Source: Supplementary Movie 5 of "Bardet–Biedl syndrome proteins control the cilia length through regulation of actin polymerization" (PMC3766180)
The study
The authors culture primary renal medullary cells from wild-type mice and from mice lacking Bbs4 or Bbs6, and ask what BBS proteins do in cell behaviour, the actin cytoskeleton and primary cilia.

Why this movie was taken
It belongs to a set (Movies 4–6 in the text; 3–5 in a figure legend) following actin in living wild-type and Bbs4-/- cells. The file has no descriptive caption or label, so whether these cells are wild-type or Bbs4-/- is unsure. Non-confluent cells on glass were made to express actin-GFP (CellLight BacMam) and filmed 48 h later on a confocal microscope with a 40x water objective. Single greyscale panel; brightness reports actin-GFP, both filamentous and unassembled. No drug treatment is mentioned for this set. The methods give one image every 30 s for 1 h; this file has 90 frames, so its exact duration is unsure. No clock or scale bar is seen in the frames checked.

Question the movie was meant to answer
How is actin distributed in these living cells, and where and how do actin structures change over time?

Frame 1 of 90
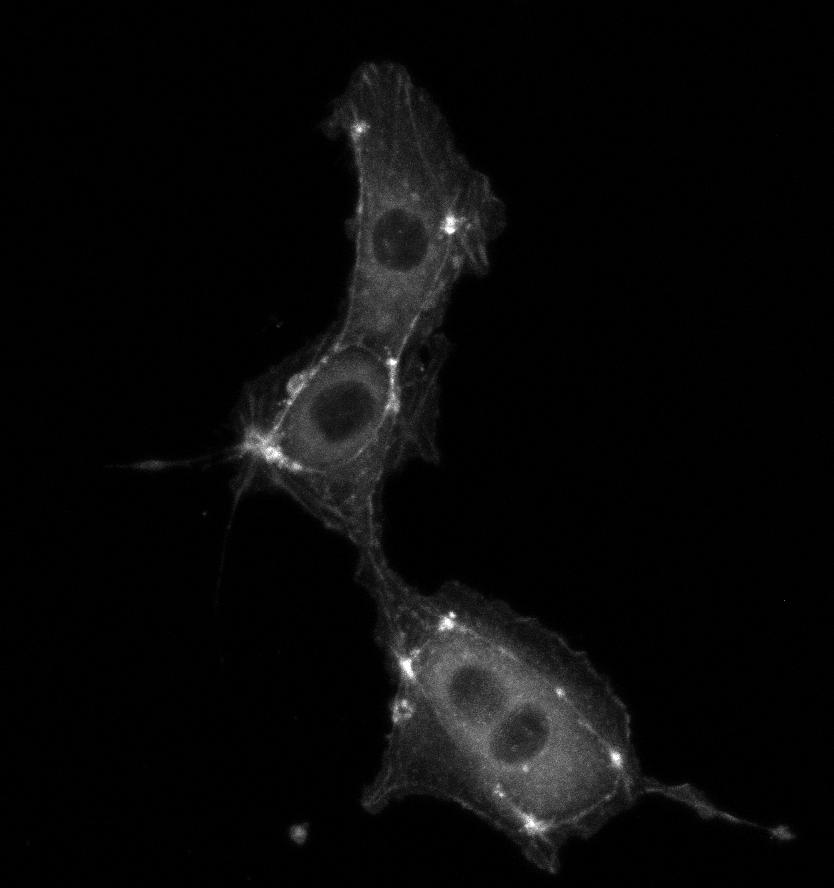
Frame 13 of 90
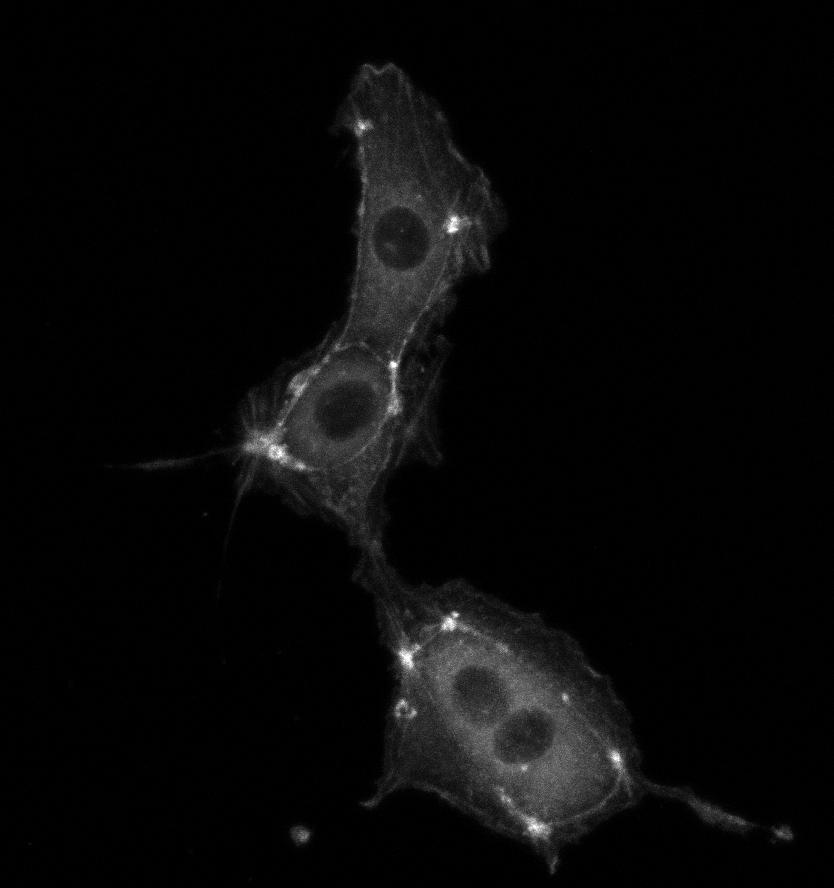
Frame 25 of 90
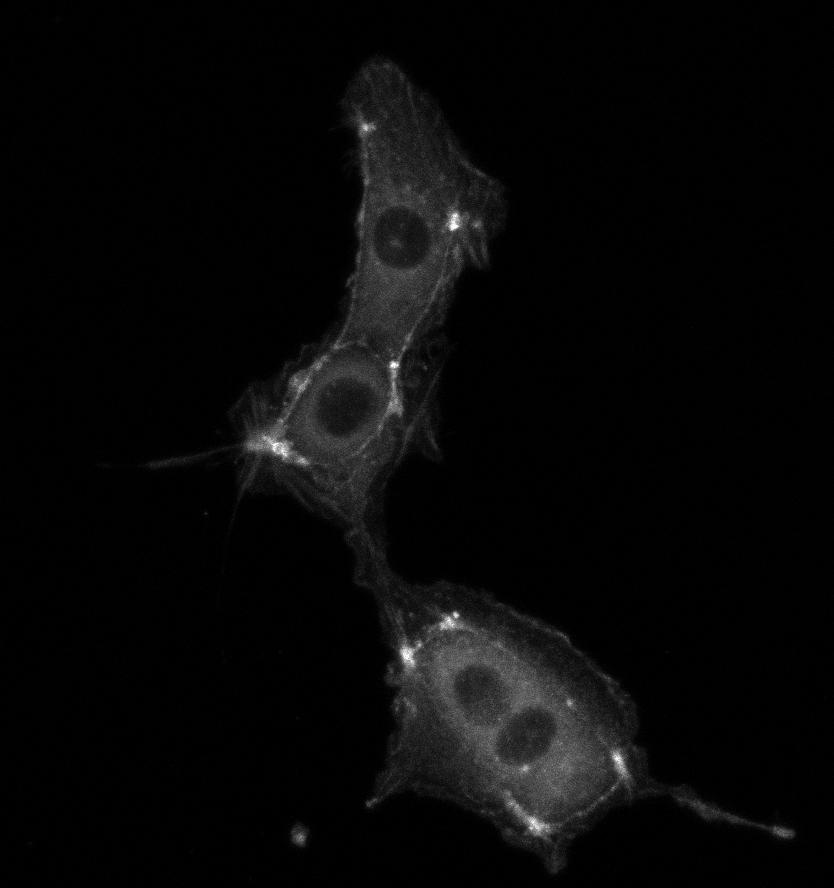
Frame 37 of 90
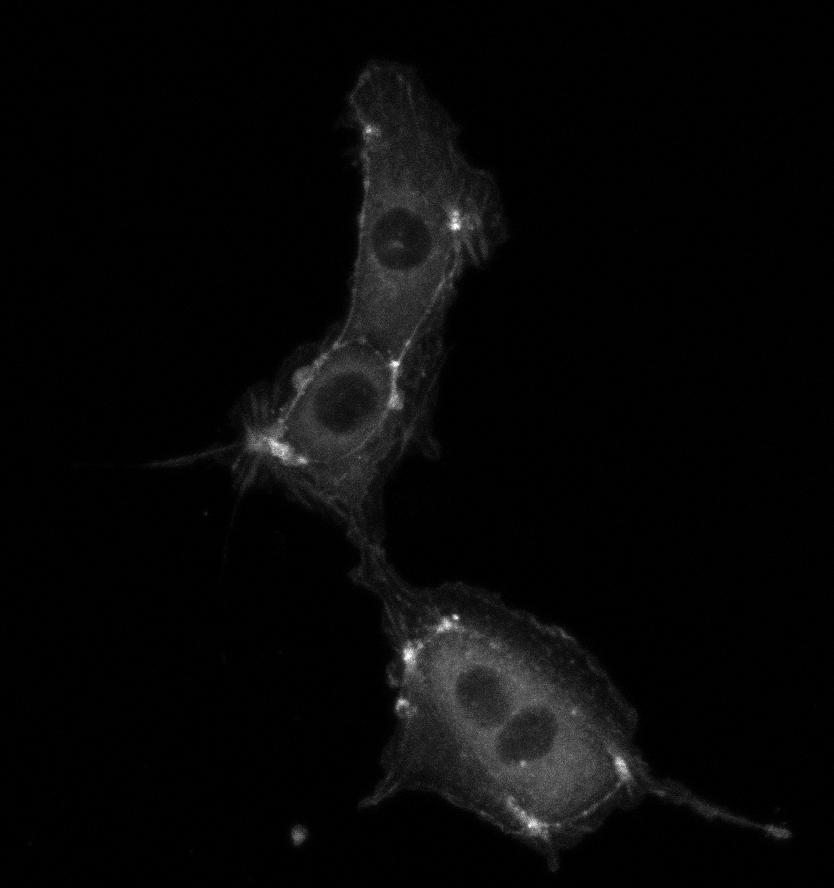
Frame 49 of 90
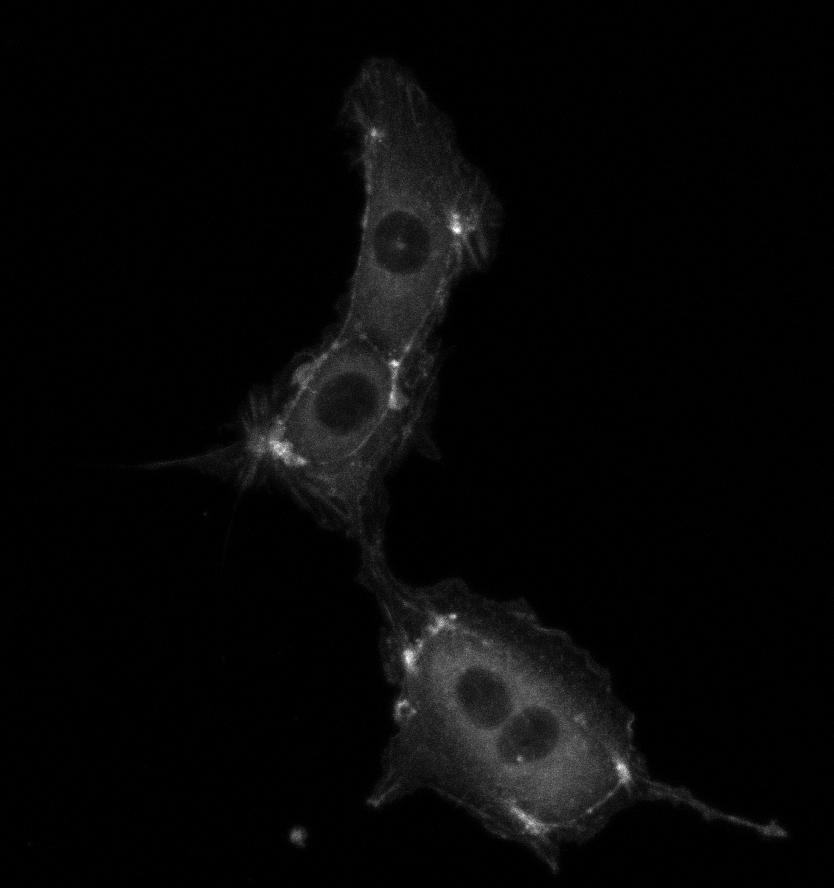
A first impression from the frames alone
An actin ring is lost and rebuilt repeatedly at almost the same margin site. Seen: a compact ring with a dark centre lasts from frame 1 to about 18-21. It fades by 26-28, re-forms by 34-39, opens or dims near 44 and is a compact ring again at 49-59. It dims around 61, weakens to remnants by 72-74, appears as two spots at 77-84, and closes from an arch at 87-90. Known: macropinocytic cups, circular ruffles and podosome-like rings can all look like this, but a single vesicle sheds its coat only once. Inference: this stretch of margin keeps a local memory, such as an adhesion, a membrane or curvature domain, or a signalling patch that re-triggers actin assembly. The first ring lasts much longer than a typical closing cup, so the early and later rings may not be the same kind of structure.

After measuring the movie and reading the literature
A small actin ring repeatedly dims and returns
At one spot on the edge of one kidney cell, a small ring of actin dimmed and recovered three times while staying in place, which may mean that actin keeps re-coating one small object or pocket, although no such object can be seen.

What is missing comes first: there is no bright field, membrane marker or z-stack, so what the ring surrounds cannot be tested. The evidence is one ring in one cell.

The ring itself is real. On the left margin of the binucleate cell it dims and recovers three times in one place. Relative to nearby cytoplasm it reads 2.50 at frame 6, 1.03 at 27, 1.78 at 37, 1.29 at 42, 2.00 at 50, 1.02 at 75 and 2.08 at 86-87; the gaps are uneven. Its centroid wanders by about 2 px and its radius stays mostly between 6 and 8.5 px. Saturation, drift, bleaching and frame jumps do not explain it, and neighbouring foci do not dim with it.

Is this place special? In absolute terms, yes: none of 54 other margin sites has two large peaks, though 7 do at a lower threshold. Scaled to each site's own brightness, no: 19 of 54 others recur at the higher threshold and the ring shows one peak. Fluctuating actin is common along this edge; a bright, compact ring returning to one spot is what stands out.

'Lost' is only partly right. A rim stands above null places in 5 of 9 dim windows, but at only 1 of the 3 minima. When actin returns after 78, it comes as two spots and then an arch on the same circle. I favour one lasting structure with a pulsing actin coat, at about 45%. Against it, the core is no darker than thin lamella, nearly fills at frame 31, and the ring widens during the first fade. A ruffle or cup that recurs at a marked site, the reader's idea, remains a serious rival at 30%; adhesion turnover and vertical movement also remain.

The reader's premise that a vesicle sheds its coat once is contradicted by PMC2920849, where phagosomes gain and lose actin repeatedly. Ruffles recurring at one position are also known (PMC4289068). What is left as new is only the setting.

Movies 4 and 6 showed no such ring (0 of 2). The source paper does not report it: Figure 2D shows stills from movies 4 and 6, and the text speaks only of apical accumulations. Genotype is unstated and nothing ties the ring to Bbs4.

Verdict: a real recurrence, mechanism untested, a new case of a known kind.

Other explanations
1. Repeated small ruffle or macropinocytic cup at a site with a local memory (the reader's idea): about 30%. For: no rim above null at 2 of 3 minima, widening during the first fade and near filling at 31, frequent fluctuation at other margin sites, and recurrent dorsal ruffles at one position in fibroblasts. Against: fixed centre and nearly fixed radius; published waves are about 5 um wide and expand.
2. Podosome or rosette-like adhesion turning over: about 13%. For: discrete bright puncta early and fibres leading to the ring. Against: nothing decisive; no adhesion marker.
3. One ring moving vertically in and out of the section: about 12%. Against: partial arcs come back sector by sector and neighbouring foci do not dim with it. Movement of this structure alone is not excluded.
4. Bleaching, saturation, lateral drift or repeated frames: not supported.

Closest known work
Nearest opened: PMC2920849 (opened in part). Repeated cycles of actin polymerisation ('flashes') round Cryptococcus phagosomes in macrophages, with actin moving in waves round the phagosome; it cites Yam and Theriot for Listeria phagosomes and describes those flashes as in epithelial cells. Same: repeated actin coats on one small round structure. Differs: macrophages and a known cargo; here a renal cell margin and no cargo seen. It contradicts the reader's premise that a vesicle sheds its coat only once. Also opened in part: PMC4289068, fibroblast circular dorsal ruffles that reappear periodically at one position; same recurrence, but waves are larger and expand. Abstract openings only: PMC5154761, PMC7616836, PMC8585483. The Yam and Theriot paper was not found in the open collection. Left as new: only the setting, one unstimulated renal cell margin.

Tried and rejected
Claim that the site is unique in recurring: kept only for absolute amplitude, since it fails when each site is scaled to its own mean. Claim that a rim survives every dimming: rejected, 5 of 9 windows and 1 of 3 minima. Claim of an actin-excluding core: not shown. Strict period: not supported. Early and late rings of different kinds: no support, similar centre and radius. First ring detector picked gaps between fibres; a stricter one ranked this ring first in movie 5 (19 of 30 sampled frames), and its hits in movies 4 and 6 were fibres, folds or patches by eye. It is less sensitive in movie 6, which is rescaled. A dark vacuole beside a focus in movie 4 never gained a closed actin ring in the frames viewed. Debris centroid tracking failed in several frames and was not used.

